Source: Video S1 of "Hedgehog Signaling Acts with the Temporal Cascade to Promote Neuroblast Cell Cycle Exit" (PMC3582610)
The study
The authors change Hedgehog signalling in neuroblasts, the neural stem cells of the larval central brain, and test what this does to their division and to when they stop dividing. A neuroblast divides asymmetrically into a large neuroblast and a small ganglion mother cell (GMC).

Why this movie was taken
It is the wild-type reference for measuring neuroblast cell cycle length, to be compared with mutants. An explanted wild-type brain at 72 h after larval hatching was filmed at 25°C by confocal microscopy. Red is histone-RFP (chromatin, nuclei); green is Tub-GFP (line G147, microtubules) together with Pon-GFP (Partner of Numb, the adaptor for the fate determinant Numb). Single panel; z-stacks (2-4 µm steps) were recorded every 5 min. The printed clock, apparently h:min:s, runs from -25 min to 1 h 30 min; what time zero marks is not stated. A white arrow is drawn in at least the last frame; its meaning is not stated. No scale is given.

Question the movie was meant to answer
When does a wild-type neuroblast divide during the recording, and how long is its cell cycle at this age?

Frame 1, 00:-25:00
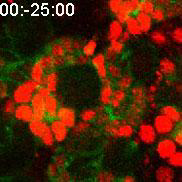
The larval central brain grows from neuroblasts, large stem cells that divide repeatedly, each time renewing themselves and budding off a small GMC, which typically divides once more to make neurons or glia. In other work, a dividing neuroblast gathers Pon and Numb into a crescent at the basal cortex and aligns its spindle with that axis, so the GMC inherits the fate determinants and the neuroblast does not. The study asks whether Hedgehog signalling sets the pace of these divisions and when they stop; this unperturbed brain supplies the normal interval, measured from one mitosis to the next.

The large, rounded, dark cell ringed by small nuclei is probably a neuroblast in interphase. It has no condensed chromosomes, no spindle and no cortical Pon crescent, and its histone-RFP is too faint to outline a nucleus, as expected if decondensed chromatin is spread through a big nucleus, though this plane could also miss the chromatin. The compact, histone-bright nuclei packed against one flank are probably its GMCs and young neurons, with some glia possible. The bright Tub/Pon-GFP streak just outside the cell could be a microtubule bundle between neighbours, perhaps left from an earlier division, but one frame cannot decide.

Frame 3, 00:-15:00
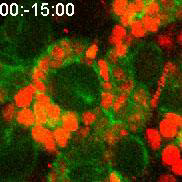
The central neuroblast is probably entering mitosis. Its dark interior has filled with Tub/Pon-GFP, from about 70% of the typical tissue level at -25 min to nearly 90% now, as expected if the nuclear envelope is becoming permeable and tubulin is entering the nuclear space. A GFP patch, absent five minutes earlier, lies off-centre toward the flank facing the bright streak, with fainter fibres trailing back across the cell. This is probably a centrosome with its aster starting to build the spindle. In other work, neuroblasts keep one centrosome active at the apical cortex through interphase and activate its sibling only at mitotic entry [PMC7433902]. No condensed chromosomes or bipolar spindle are visible, but histone-RFP is too faint in this cell for that to exclude mitosis.

A small shift of the focal plane could exaggerate the change, because some surrounding nuclei also changed outline. The large cell past the bright streak shows a GFP focus at its edge at -20 min and a thin arc along that side at -15 min. The arc may be cortical Pon or peripheral microtubules, so it does not yet show that this cell is dividing. The streak outside the central cell persists, consistent with a stable microtubule bundle.

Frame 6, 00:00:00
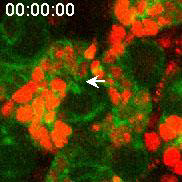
The central neuroblast has divided, giving the first reference point for its cell cycle. At -10 min a narrow Tub-GFP bundle crosses most of the cell, which is still round and unfurrowed, so this is probably a metaphase or early anaphase spindle. By -5 min a short bright bar lies where the cell has narrowed on one side, probably the central spindle squeezed by the cytokinetic furrow into a midbody. The bar, next to the arrow drawn at -10, -5 and 0 min, lies off-centre, as expected when a small GMC is cut from a large neuroblast, although the new GMC is hard to pick out among its neighbours. The neuroblast's interior darkens again at this step, as a re-forming nucleus would by excluding tubulin.

At 0 min the bar is a broader patch, and the retained neuroblast shows a faint, rounded, probably re-forming nucleus, with a GFP arc on the side away from the GMC. Because Pon should go to the GMC, this arc is probably microtubules from the neuroblast's retained centrosome. No condensed chromosomes are clearly visible in this division.

At -5 min a thick GFP bar, probably another spindle, also appears in a large cell beyond the histone-bright cluster, so a second neuroblast is probably dividing within minutes of the first.

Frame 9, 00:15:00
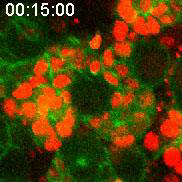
The neuroblast has left mitosis and settled back into interphase, so the clock on its next cycle is running. The broad Tub/Pon-GFP arc on the side away from the GMC is gone by 5 min, and the cell is again round and dark, without a spindle or condensed chromosomes. In the arc's place a compact GFP focus stays at the neuroblast's edge through 15 min, fading slowly. It is probably the retained centrosome, docked opposite the GMC; in other work this centrosome remains active at the apical cortex in interphase [PMC7433902]. The shrinkage from arc to focus fits mitotic microtubules being dismantled as Cdk1 activity falls, though a focal shift probably contributes to its suddenness.

A thin GFP bundle remains just inside the edge where the GMC was cut off at 5 and 10 min and has almost vanished by 15 min, probably leftover central-spindle or midbody microtubules. The new GMC still cannot be singled out.

Two neighbours behave differently. A large neuroblast beyond the progeny on the GMC side forms a GFP focus at 10 min, and at 15 min GFP-bright fibres flank irregular histone-bright patches, probably a mitotic spindle with condensed chromosomes. In the large cell adjoining the central neuroblast's other side, a bright GFP focus appears only at 15 min; it may be a centrosome's aster before mitosis.

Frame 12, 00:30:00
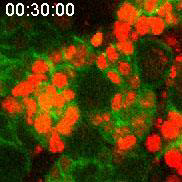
The central neuroblast remains in interphase half an hour after dividing: through 30 min it stays dark, with no spindle, strong aster or cortical Pon crescent. In other work, larval neuroblasts divide about every 1.3 to 1.6 h in culture [PMC3832664], so it is probably growing back the volume given to its GMC and replicating DNA, though neither marker reports S phase.

The large cell adjoining its side away from the GMC probably entered mitosis on its own schedule. The GFP focus at 15 min is replaced at 20 min by an elongated bar, resembling the central neuroblast's spindle during division. This strengthens the earlier mitotic reading over a lone centrosome drifting into focus.

By 25 min the bar has gone and a GFP-rich boundary separates two dark regions. The same boundary was already there between -25 and 10 min, so it is an existing cell border coming back into view and not evidence of cytokinesis. The region on the central neuroblast's side is now darker than before the focus appeared, which could be a re-formed nucleus excluding tubulin after mitosis, or a plane that simply cuts through a nucleus. No GMC can be identified, leaving this division's completion unproven.

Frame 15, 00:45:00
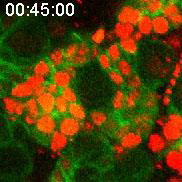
The central neuroblast is still in interphase: through 45 min it stays dark and forms no spindle or lasting aster. A faint Tub/Pon-GFP oval just inside its edge at 35 min is gone by 40 min, too brief to count as a centrosome maturing for mitosis. Its last spindle was present by -10 min, so this cycle already exceeds about 55 min.

Two other large cells, probably neuroblasts, now show a broad, faint histone-RFP nucleus, most clearly at 40 min. One is the cell that held spindle-like fibres and histone-bright patches at 15 min, so it has probably left mitosis and decondensed its chromosomes. Both support the idea that interphase neuroblasts spread their chromatin through a large nucleus. The central cell's steady dark core, with Tub-GFP at about 60% of the tissue level, is probably such a nucleus excluding tubulin, so its histone-RFP is more likely too dim to see than out of plane.

Among the probable progeny, an elongated histone-bright profile beside the neuroblast resolves into two rounded nuclei. Without condensed chromosomes or a spindle, these are more likely overlapping neighbours separating or coming into focus than a dividing GMC.

The large cell that held a bar at 20 min shows no spindle, consistent with mitotic exit but not proving it.

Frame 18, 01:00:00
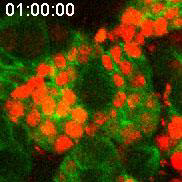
The large neuroblast beside the central one, across a row of small progeny, goes through mitosis, giving the movie's clearest metaphase. Its histone-RFP is still a broad, faint nucleus at 45 min and becomes patchier at 50 min, when a GFP patch, probably an aster, appears near its edge. At 55 min a Tub-GFP spindle crosses two compact histone-bright blocks at right angles, as expected of a metaphase plate with chromosomes ringing the spindle. By 60 min plate and spindle are gone, and a dimmer histone patch lies toward the far spindle pole with GFP beyond it. That displacement along the spindle axis fits anaphase, with one chromosome set moving to the pole kept by the neuroblast. A focal shift could contribute, and no GMC is identifiable yet.

Condensed chromosomes are therefore easy to see in this neighbour but were not in the central neuroblast's division. The comparison is uneven, because the central cell's histone-RFP is also much fainter in interphase, so its chromosomes could have gone undetected even within the plane.

The central neuroblast remains in interphase; counted from its spindle at -10 min, its cycle now exceeds about 70 min. Neighbouring neuroblasts evidently divide out of step.

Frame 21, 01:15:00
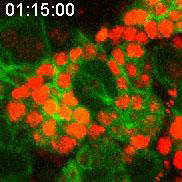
The central neuroblast is entering its next division, which will close its first measured cycle. A Tub/Pon-GFP focus appears just inside its edge at 65 min, beside the row of small progeny, perhaps the second centrosome becoming active. At the same time the dark interior begins to fill with GFP, from about 63% of the tissue level at 60 min to 78% at 70 min and 85% at 75 min, probably as the nuclear envelope becomes permeable and tubulin enters. A small, dim histone-RFP patch shows near the cell's centre at 65 min and again, larger and lobed, at 75 min, probably condensing chromosomes. At 75 min bright fibres run from the interior to the edge and are strongest at the end away from the last GMC, probably an aster building a spindle; no metaphase plate or furrow is visible. The same filling of the interior was seen at -20 min and the same one-sided aster at -15 min, so the cycle is about 90 min, give or take a frame. A plane shift could contribute.

The neighbouring neuroblast in metaphase at 55 min has a broad, faint histone-RFP nucleus again, clearest at 70 min, at its far pole, so it has completed anaphase and decondensed its chromosomes. From about 65 to 70 min a small histone-bright nucleus appears on the opposite side of the old plate, where the neuroblast had been, and stays. It is a good candidate for the new GMC.

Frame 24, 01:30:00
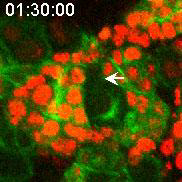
The central neuroblast goes through its second mitosis, closing one measured cycle. At 80 min a bipolar Tub-GFP spindle spans the cell, with small, dim histone-RFP patches aligned across its middle at right angles to the spindle, probably a metaphase plate. This supports the mitotic reading of the first division, where chromosomes were not seen. By 85 min the cell is longer and the spindle a thin bundle, with faint histone near the GFP-bright end, as expected in anaphase or telophase.

At 90 min a strong GFP arc cups a dark, rounded region, probably the re-forming nucleus. The arc lies inside the cell rather than on its edge, favouring microtubules from the retained centrosome over cortical Pon. The GMC probably forms at the narrower, arrowed end, but no complete furrow or separate GMC is visible.

The same arc marked 0 min, and the arrows drawn at -10, -5 and 0 min return at 80, 85 and 90 min, so the cycle is about 90 min, give or take 5. The spindle at 80 min lies within about 10° of the one at -10 min in this view, so the neuroblast has kept its division axis.

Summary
Larval brain neuroblasts alternate long interphases with brief asymmetric mitoses, each time renewing themselves and budding off a GMC. The central neuroblast's dark interior was filling with Tub-GFP by -20 min, probably as its nuclear envelope became permeable. A one-sided aster followed at -15 min, a spindle at -10 min and a midbody-like bar at -5 min, and at 0 min a microtubule arc cupped its re-forming nucleus on the side away from the presumed GMC. The arc shrank to a focus, probably the retained centrosome, until about 15 min. The cell then stayed dark, without a lasting spindle, until about 60 min, presumably regrowing and replicating DNA, which these markers do not report. Its interior filled with GFP again from 65 min, with a dim, probably condensing histone patch; the aster came at 75 min, a spindle with a probable metaphase plate at 80 min, a thin late spindle at 85 min and the arc at 90 min. A neighbouring neuroblast reached metaphase at 55 min, re-formed its nucleus at the far pole by 70 min, and left a small new nucleus on the other side, probably its GMC. Numb and Pon segregation could not be followed, because microtubules share their channel and no clear Pon crescent appeared.

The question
The central neuroblast divided around -10 to 0 min and again around 80 to 90 min, so its cycle lasted about 90 min, give or take 5. Matched landmarks agree: interior filling at -20 and 70 min, aster at -15 and 75, spindle at -10 and 80, post-mitotic arc at 0 and 90. The arrows at -10, -5 and 0 min and at 80, 85 and 90 min evidently mark the two divisions. Other work gives about 1.3 h for type I and 1.6 h for type II neuroblasts in culture [PMC3832664], so 90 min is ordinary. The movie answers clearly when this cell divided, but only partly what the wild-type cycle length is, since it gives one complete interval from one cell. Chromosomes were not seen in its first mitosis, perhaps because its histone-RFP is dim, and neither of its GMCs nor its second furrow was resolved. Many cells and brains are needed to compare with mutants.

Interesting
1. The neuroblast kept its division axis: the spindles at -10 and 80 min lie within about 10° in this view, and the arcs at 0 and 90 min are on roughly the same side. In other work successive axes differ by 24 ± 15° in 3D, and both the retained centrosome and the last-born GMC help to hold them [PMC6138640]. Fairly sure; test with centrosome and apical Par-complex markers in 3D, then ablation of the centrosome or the GMC.

2. GFP-bright strands persist among the progeny nuclei, with a focus in the most histone-bright group in every frame, and are modestly stronger by 90 min, beyond a slight brightening of the whole field. They could be neurites of sister neurons bundling into a shared tract, or midbody remnants. The persistence is clear, the identity a guess; test with lineage-labelled membranes, a neuronal marker and a midbody marker.

3. Neighbouring neuroblasts divide out of step: spindles or spindle-like figures appear in different large cells at -10, -5, 15, 20 and 55 min, suggesting that no shared signal triggers each mitosis, though one could still set the pace. Another large cell shows a GFP focus and then an arc at -20 and -15 min and again at 50 and 60 min, perhaps a second cycle of about 70 to 75 min, but without chromosomes this is a guess. Fairly sure of the asynchrony; test by tracking many neuroblasts and altering Hedgehog in single lineages.

